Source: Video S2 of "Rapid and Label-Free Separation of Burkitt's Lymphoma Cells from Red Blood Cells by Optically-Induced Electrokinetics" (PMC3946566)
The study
The authors use optically-induced dielectrophoresis. Light projected on a photoconductive silicon layer makes it locally conductive, so under an AC voltage the bright pattern acts as a virtual electrode that can attract or repel nearby cells. They apply this to Raji cells (a human Burkitt's lymphoma line) and red blood cells from volunteers.

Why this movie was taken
It tests the Raji to red blood cell mixture at 1:40; another movie tests 1:10. The cells are unlabelled, in isotonic solution in a chamber about 60 µm high, seen by light microscopy in a single view. Raji cells are modelled as spheres of 6 µm radius, red blood cells as flattened discs of 3.5 µm radius. The bright yellow-green bands are the projected light, not a cell marker: the wide line (25 µm) is moved by computer from left to right, the narrow line (15 µm) is stationary. Voltage 20 Vpp, 50 kHz. Line speed is given as 12 µm/s for the 1:10 test, with the same procedure here. No clock or scale bar is visible in the two frames seen; frame interval not stated.

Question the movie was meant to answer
How does each cell type move relative to the two lines as the wide line is moved?

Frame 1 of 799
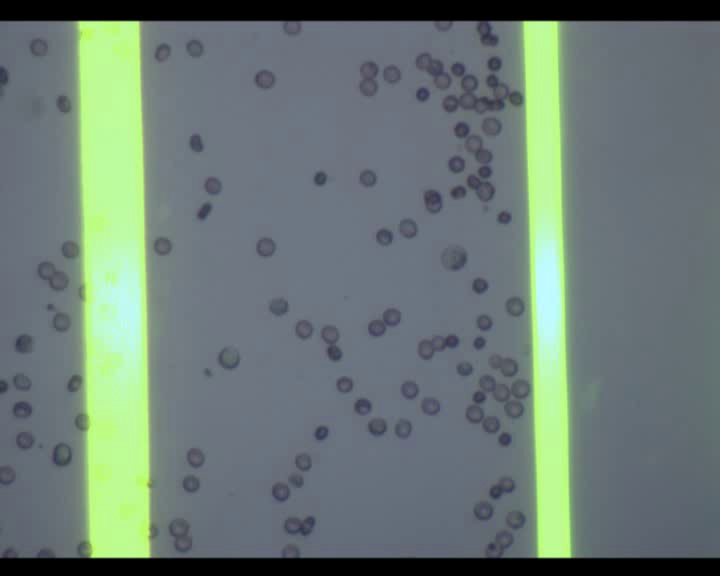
This chamber holds two human blood-lineage cells that an electric field polarises differently. Red blood cells are small, flexible discs without a nucleus. Raji cells are larger, nucleated lymphoma cells, and lymphoid surfaces are often folded, which increases membrane capacitance. At 50 kHz an intact membrane still largely insulates the cytoplasm, so cell size, membrane capacitance and medium conductivity determine whether field gradients at a lit edge pull a cell in or push it away. The force also scales roughly with cell volume. Sweeping the wide line toward the narrow one will test whether these passive properties separate the two types; no active motility is needed.

The red cells, many with pale centres, are scattered between the lines and crowd just short of the narrow one, while the far side is nearly empty. An earlier sweep or repulsion by the narrow line could explain this, but uneven loading could too, and one frame cannot show a force. Smaller, darker profiles are probably tilted or rounded red cells. Two larger, granular cells, one in the open middle and one nearer the narrow line, are probable Raji cells, plausible at 1:40. Neither touches a line. A third cell, about 9 µm across and with a bright centre, lies behind the wide line and is a less certain candidate. Faint shapes within the wide band may be cells, but glare hides them.

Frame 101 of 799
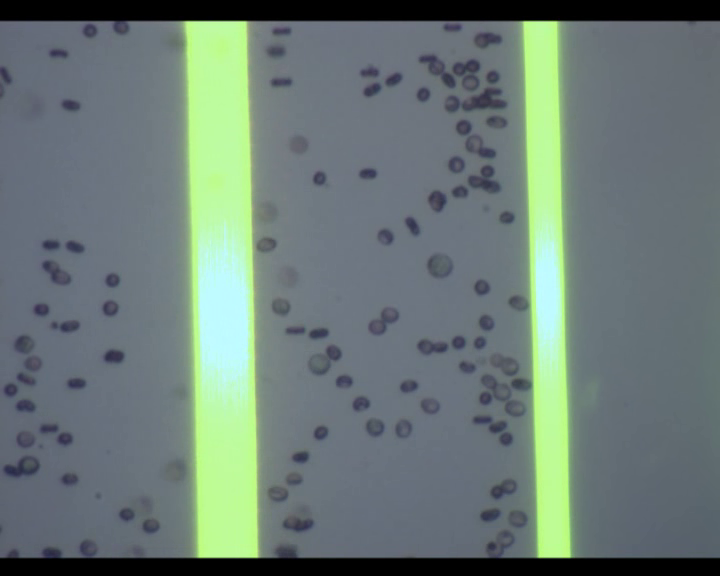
The field now polarises the cells: red cells turn, and the probable Raji cell is driven ahead of the wide line. Nothing changes at first. Then red cells, beginning near that line, switch from pale-centred discs to short, dark rods, many pointing across the lines. This fits electro-orientation: the induced dipole tips a disc on edge along the mainly vertical field and its sideways fringe, and supports reading the dark profiles as tilted discs.

As the line sweeps, the mid-chamber Raji cell keeps ahead of it without contact, while red cells nearby barely shift until the edge arrives. Some of those are then pushed along and blur, probably lifted; others apparently pass through to the trailing side. Cells once hidden in the band emerge behind it. The second Raji cell drifts away from the narrow line, while the red crowd there stays put. Both types therefore seem to show negative dielectrophoresis, with the larger Raji cells repelled over a longer range, probably because force grows faster with size than drag.

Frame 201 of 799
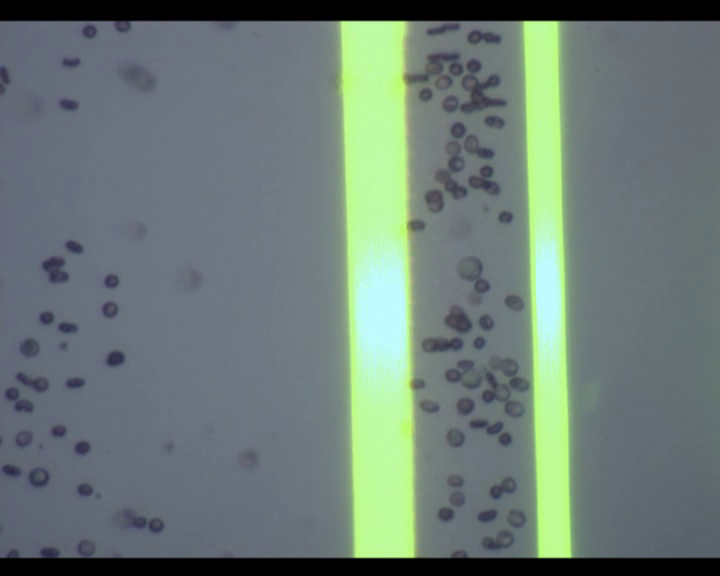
The moving field gradient now herds both cell types toward the narrow line, and the cells settle at different distances ahead of it. The swept Raji cell rides about one wide-line width in front, probably where negative dielectrophoresis balances drag at the line's speed. The second Raji cell stays parked until the edge comes within a similar distance, then starts moving forward too, so the onset depends on range, not contact.

Red cells are also pushed, which refines my earlier view that they mostly wait for the edge, but many ride closer and some lie against it. A few are overtaken and emerge behind as blurred, probably lifted discs; one then drifts backward, as expected if the trailing edge also repels.

Tilted red cells join end to end in short rows across the gap, probably pearl chains held by attraction between their induced dipoles. The crowd at the narrow line barely moves, and cells far behind the sweep mostly stay put.

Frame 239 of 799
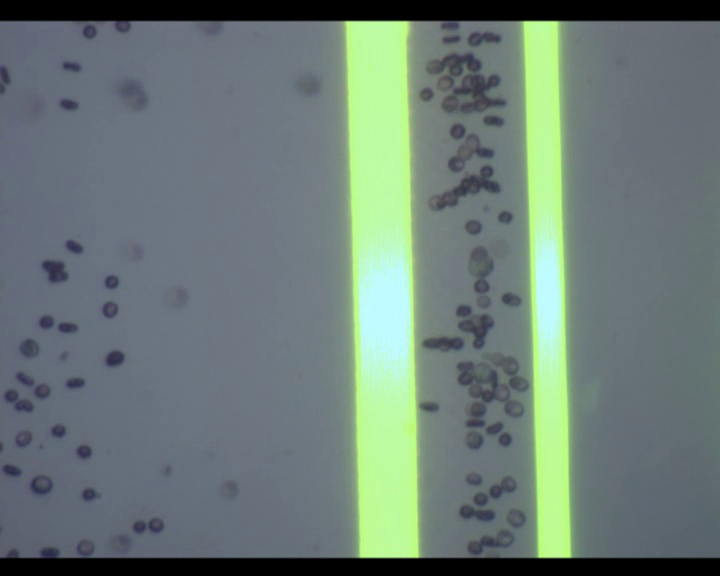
The wide line has almost stopped, and the cells now relax into the weak-field valley between the two lit edges. Without a moving edge to outrun, they should settle where opposing negative dielectrophoretic pushes, plus floor friction, balance. Red cells released from the wide edge move inward quickly and then slow; those nearest the narrow line hardly shift. Both probable Raji cells creep forward and settle slightly nearer the narrow line, perhaps because its narrower footprint repels less. A blurred, probably lifted red cell slides until it overlaps one of them, so the same valley collects both types and separation is incomplete.

Tilted red cells link into a longer oblique chain, while a few rods near the wide edge stay put, perhaps stuck to the floor.

Behind the line, out-of-focus cells drift backward, faster nearer the edge, but also along it, while most focused cells stay still. Fluid flow may therefore contribute to the backward drift I attributed to repulsion.

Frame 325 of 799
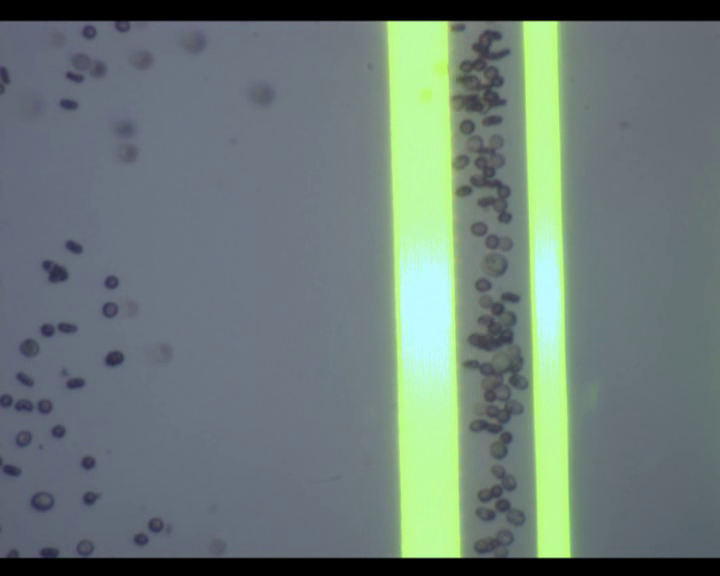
The two lit edges now squeeze both cell types into a single column, as expected if the weak-field valley narrows and shifts when the wide line resumes a slow, stepwise advance of about 16 µm. The upper probable Raji cell moves forward only about a third as far as the line and the second about half as far, leaving both roughly midway between the edges. They no longer keep their earlier lead, probably because the narrow line's opposing push now matters more. Red cells on the wide side are driven inward, those by the narrow line hardly move, and none visibly crosses it, so separation gets worse.

The short row of tilted red cells, which I thought stuck, holds until the edge reaches it, then jumps inward and clumps; a lone rod nearby disappears under the line. The oblique chain also breaks up, and the red cell overlapping a Raji cell slides off.

Behind the line, most out-of-focus cells drift together along it while focused cells stay put, strengthening the case for bulk flow; one nearer the line moves mainly backward, so repulsion may still contribute.

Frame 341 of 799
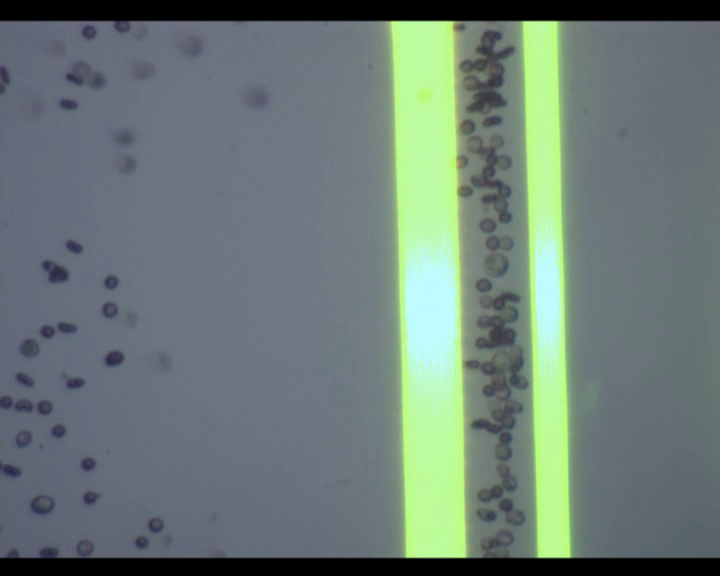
The wide line holds still for most of this interval, then takes one short step of roughly 2 µm, so hold and step can be compared. During the hold, red cells still creep inward, and a tilted rod in the crowded upper cluster pulls away from the wide edge, probably under continued repulsion and attraction to its neighbours' induced dipoles. Once the line steps, one disc just above a Raji cell moves inward faster, while both probable Raji cells barely shift, as expected near the weak-field valley's midpoint.

Response varies among red cells: two discs at the edge stay put, and one becomes partly covered by the light. Floor adhesion or height in the field could explain this, so red cells may differ in friction as much as in polarisability.

None visibly crosses the narrow line. Behind the wide line, out-of-focus cells keep drifting along it, and the nearest also backward, even during the hold, so this drift does not require line motion.

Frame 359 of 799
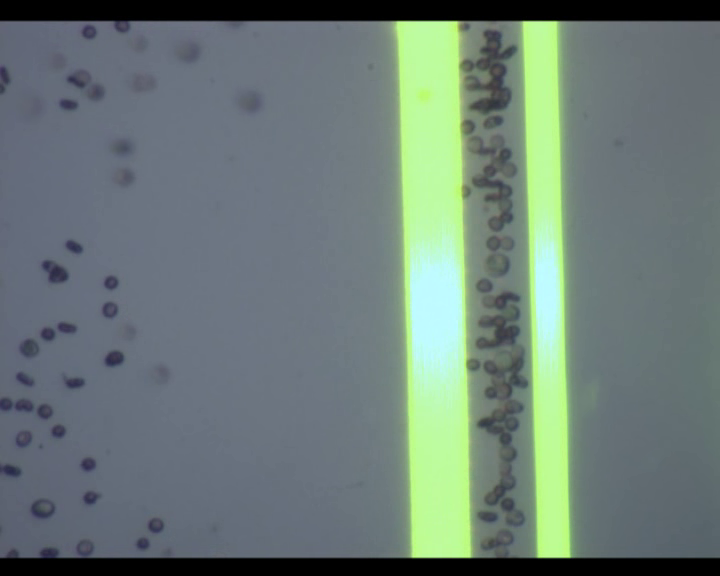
The red cells keep packing into the valley between the lit edges while the wide line is still, so they respond to the standing field gradient and not only to its motion. During the hold, a disc above the upper probable Raji cell moves about 3 µm inward to join its neighbours, probably through repulsion plus dipole attraction. Both Raji cells barely move, even when the line steps about 2 µm at the end.

The two edge discs now diverge. One vanishes from the edge before the step; it may have jumped into the cluster opposite, where a disc appears, or slipped under the glare. The other stays fixed as light partly covers it, consistent with floor adhesion. Lower down, an edge-on red cell turns face-on, so tilting is reversible.

Out-of-focus cells still drift along the line, as does a speck beyond the narrow line, strengthening the case for chamber-wide flow.

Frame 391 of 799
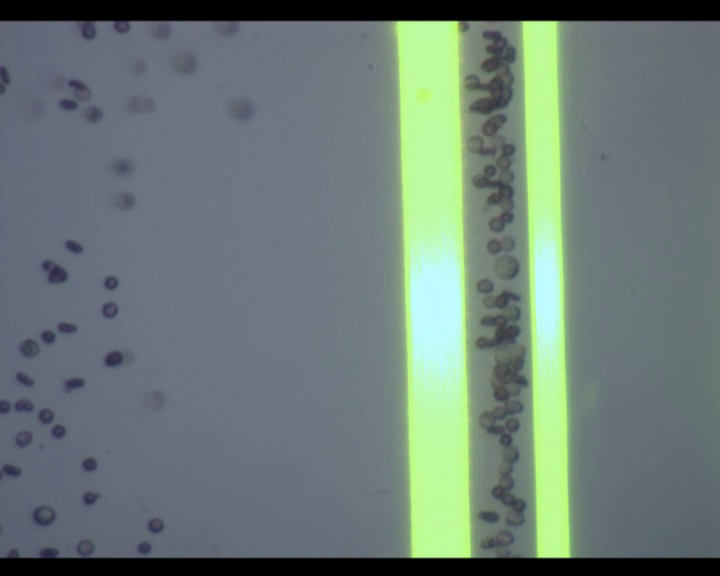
The cells now yield to the standing field one at a time. The wide line shows no resolvable movement, yet red cells leave its edge at different moments and each jumps into the cluster opposite. This fits a constant repulsive push acting on discs held unequally by floor friction or adhesion. The disc I called fixed is among them, so any adhesion was temporary.

The upper probable Raji cell stays still for most of the interval, then shifts about 4 µm toward the narrow line within a few frames. The disc beside it barely moves, so flow is unlikely; release from the floor is a better guess. My earlier view that it rested at the valley's midpoint now looks incomplete: friction probably held it there. Lower down, another edge-on red cell turns face-on.

The speck beyond the narrow line drifts along and toward it, in the same oblique direction as out-of-focus cells behind the wide line. Flow could therefore also explain their backward component.

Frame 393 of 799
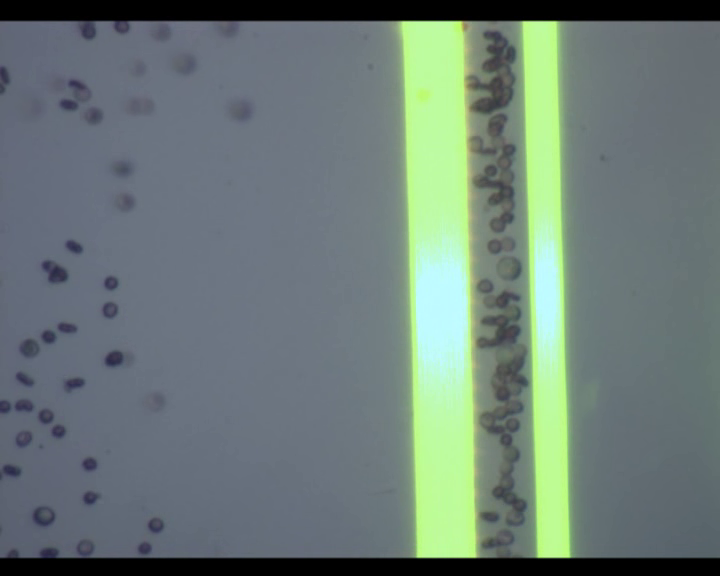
The cells are nearly at rest in the narrowed valley, and a single step of the wide line, about 2 µm, hardly disturbs them. Most red cells between the lit edges keep their places within roughly a micrometre, though the push on them should have risen as the gap shrank. Friction, crowding and contact with neighbours probably hold them for the moment. An oblique pair of dark red cells in the upper column draws together, perhaps through dipole attraction, while the disc at the upper end of the wide edge becomes largely covered by light instead of jumping inward.

The upper probable Raji cell shifts about 1 µm more toward the narrow line and slightly along it, while the red disc on its wide-line side stays still. Because this cell had already started moving before the step, it is probably finishing its slide after release, though the step may have helped. The second Raji cell, in the cluster, does not clearly move.

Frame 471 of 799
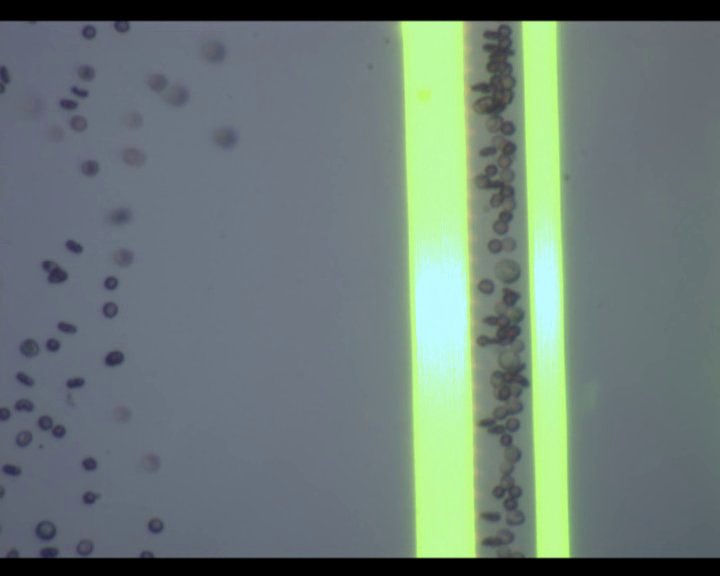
The trapped column is close to mechanical balance. With the wide line still, both probable Raji cells shift by no more than about 1 µm and remain among red cells, so holding the field does not sort the two types. Red cells still rearrange locally: late on, a pale disc leaves the wide edge and a tilted rod appears just inward, probably the same cell. Lower down, a face-on disc turns edge-on, so tilting runs both ways, probably as field torque competes with contact from neighbours.

Behind the wide line, out-of-focus cells far from it drift about 20 µm along it but barely backward, while the nearest moves about 11 µm along and 6 µm backward. Uniform flow alone does not fit, so local repulsion or circulation probably adds to it, though cell heights differ. The speck beyond the narrow line still approaches it, so simple repulsion cannot explain everything. Most focused cells stay put, but a few creep along with the flow, suggesting weak floor contact.

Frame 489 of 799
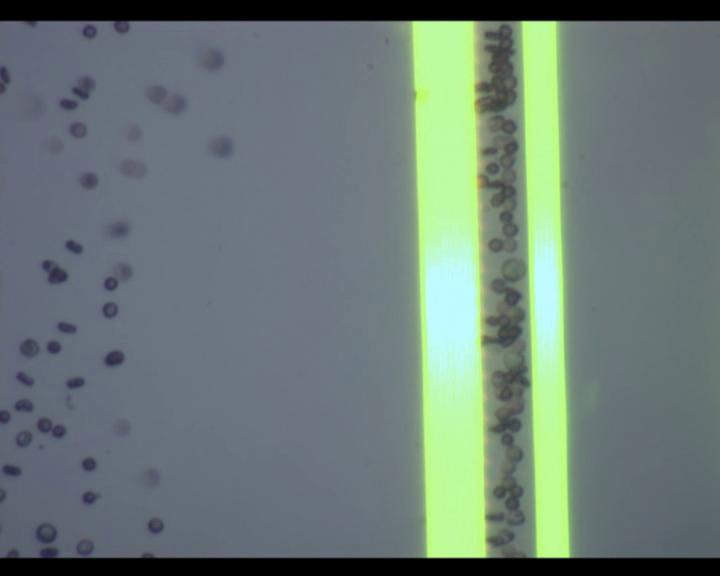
Two more small advances of the wide line, totalling about 4 µm, tighten the valley, and both probable Raji cells now yield. Each moves roughly 1.5-2 µm toward the narrow line, in shifts that roughly follow the two steps. They barely moved at comparable earlier steps, so the stronger gradient in the smaller gap may now overcome floor friction and neighbour contact. The upper one ends almost against the narrow edge without crossing, suggesting that the valley lies nearer that line, where opposing repulsion still probably stops it.

Red cells respond unevenly. The disc beside the upper Raji cell stays through the first step, then jumps about 5 µm inward around the second. Lower down, an edge-side rod leaps into its cluster during the hold, like a delayed release. Others stay put and become partly covered by light, probably adhering.

Behind the line, out-of-focus cells nearest the edge drift slower along it but more backward than distant ones, supporting local repulsion or circulation added to bulk flow.

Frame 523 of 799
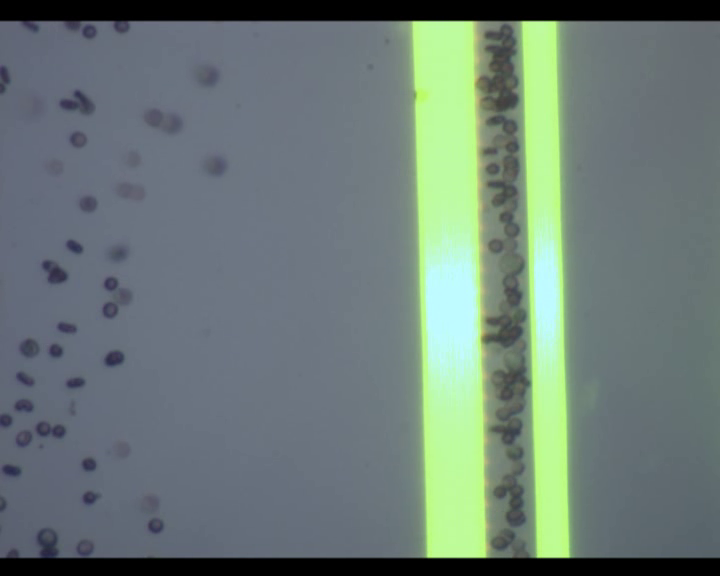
The squeezed column keeps settling under a constant field: the wide line is still, yet red cells continue to leave its edge singly. The disc beside the upper probable Raji cell moves about 5 µm into the column just below it, and by the end that Raji cell sits about 2 µm further along the line, against the background drift. Crowding therefore probably moves it more than flow does. The second Raji cell stays put. Lower down, an edge-side rod leaves early and the cluster opposite gains a cell, while its neighbour turns face-on.

Behind the line, one blurred red cell passes two sharply focused discs without displacing them, so it is probably travelling above them in the flow. Another drifting cell slides past a rod, which swings round, probably through dipole attraction or contact. Cells nearest the line still drift about 7 µm along it and 2-3 µm backward, while distant ones go about 9-10 µm with almost no backward motion, the same gradient as before.

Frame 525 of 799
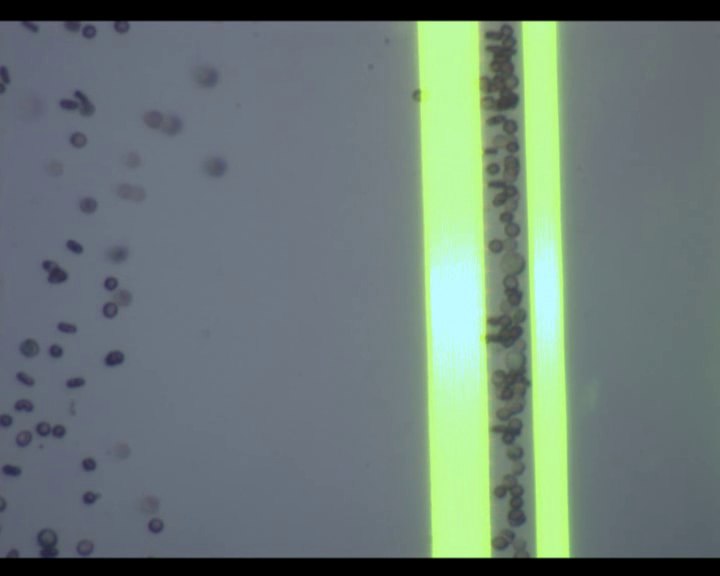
The field gap narrows faster than the cells respond. The wide line steps about 2 µm toward the narrow one, leaving a valley only moderately wider than a Raji cell, yet both probable Raji cells and most red cells hold position to within about a micrometre. Repulsion should rise at once, so floor friction and neighbour contact probably delay the response, though two frames may simply be too short to show it.

The advancing edge instead overlaps red cells that do not yield: the outer end of an edge-on rod beside its cluster, and a pale disc in the upper column, are now partly covered by light.

At the trailing edge, a red cell that was partly inside the light is uncovered as the line moves off it. It stays in place, neither carried along nor yet pushed backward. It is probably stuck to the floor, showing that adhesion can outweigh the field for some cells and let the line pass over them.

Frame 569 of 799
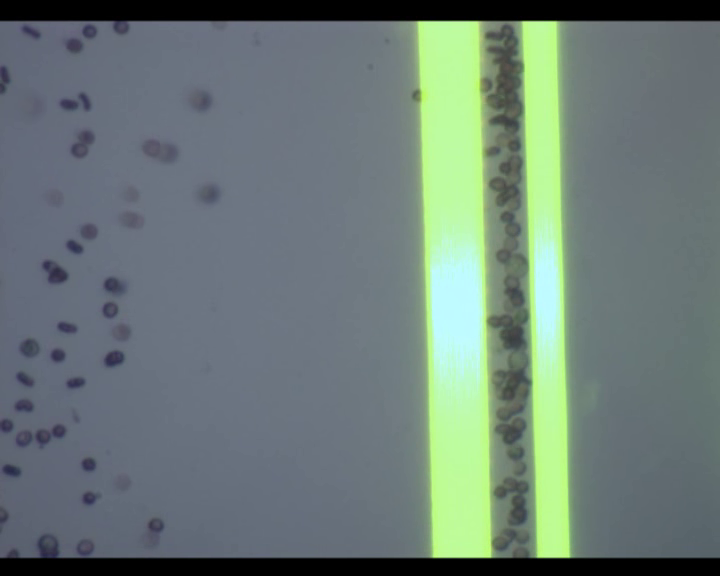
The cells now catch up with the last step: the wide line is still, yet both probable Raji cells shift roughly 1-2 µm toward the narrow line. This supports a delayed response under a steady push, with floor friction or neighbour contact probably slowing it. The upper one lies almost against the narrow edge but does not cross.

Red cells yield unevenly. The rod whose end was covered by light leaves the wide edge within the first few frames, and the clump opposite darkens. The disc beside the upper Raji cell moves about 5 µm, partly along the column, while another stays at the edge. The uncovered cell at the trailing edge has not moved, strengthening the case for adhesion.

Behind the line, blurred cells pass or overlap focused discs without displacing them, as expected for flow above the floor. Those nearest the line again drift less along it (about 10 versus 14 µm) but more backward. A sharper disc slides away from the rod pair, so that contact was only temporary.

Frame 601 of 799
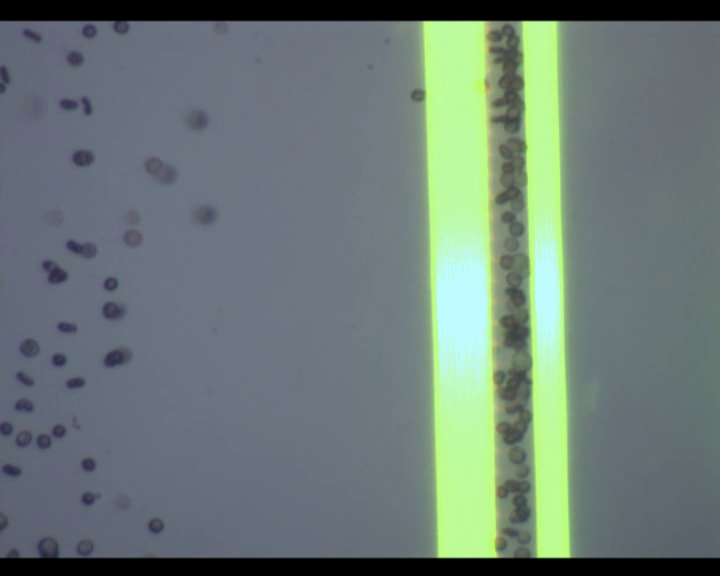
The red cells answer another 2 µm advance of the wide line one by one. The step comes at the start and the line then holds, yet several cells leave its edge at different moments: a disc in the upper column moves inward first, then one opposite the lower cluster, and last a partly covered rod, after which a rounder, tilted disc appears beside the column. This staggered release under a steady field again fits unequal floor friction. A higher disc fails to yield and becomes largely covered.

Both probable Raji cells shift only about 1 µm toward the narrow line and do not cross, probably because opposing repulsion and crowding leave little room. A red disc slides about 3 µm against the upper one, so the types remain mixed.

At the trailing edge, the cell now fully uncovered stays put, further supporting adhesion. Blurred cells still drift along the line, the nearest also backward, passing over focused discs. A few focused discs drift too, one up to a rod and another onto its neighbour, so floor hold varies.

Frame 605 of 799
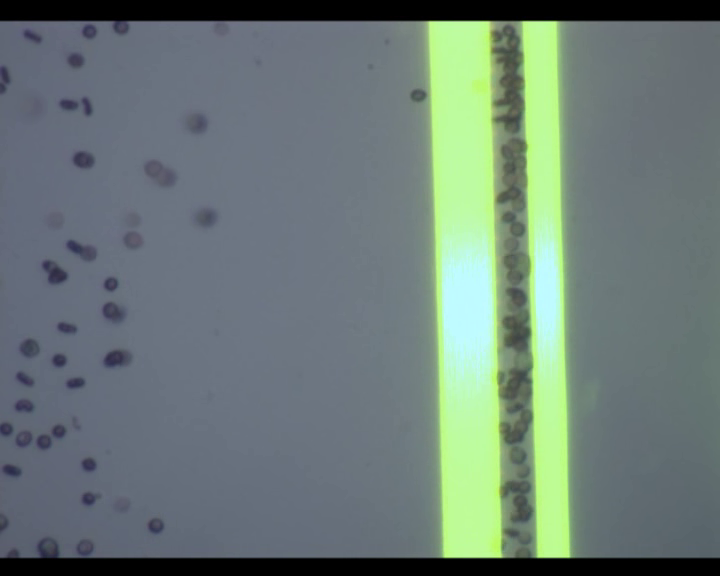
The narrowed valley now leaves the cells little room, and some red cells answer this step of the wide line almost at once. The line advances about 2 µm, reducing the gap to roughly 13 µm, close to one modelled Raji cell diameter. The red disc on the wide-line side of the upper probable Raji cell moves inward about as far as the edge does, as does a disc higher in the column, so friction delays only some cells. Others barely yield: edge discs beside the lower clusters become partly covered by light, and the lowest is mostly hidden.

Both probable Raji cells shift by less than 1 µm and stay beside the narrow edge, probably held by opposing repulsion and their packed neighbours.

At the trailing edge, the adhering cell stays put as the line moves away. Blurred cells keep drifting roughly 1 µm along the line, close to their earlier rate, supporting background flow that does not depend on the step.

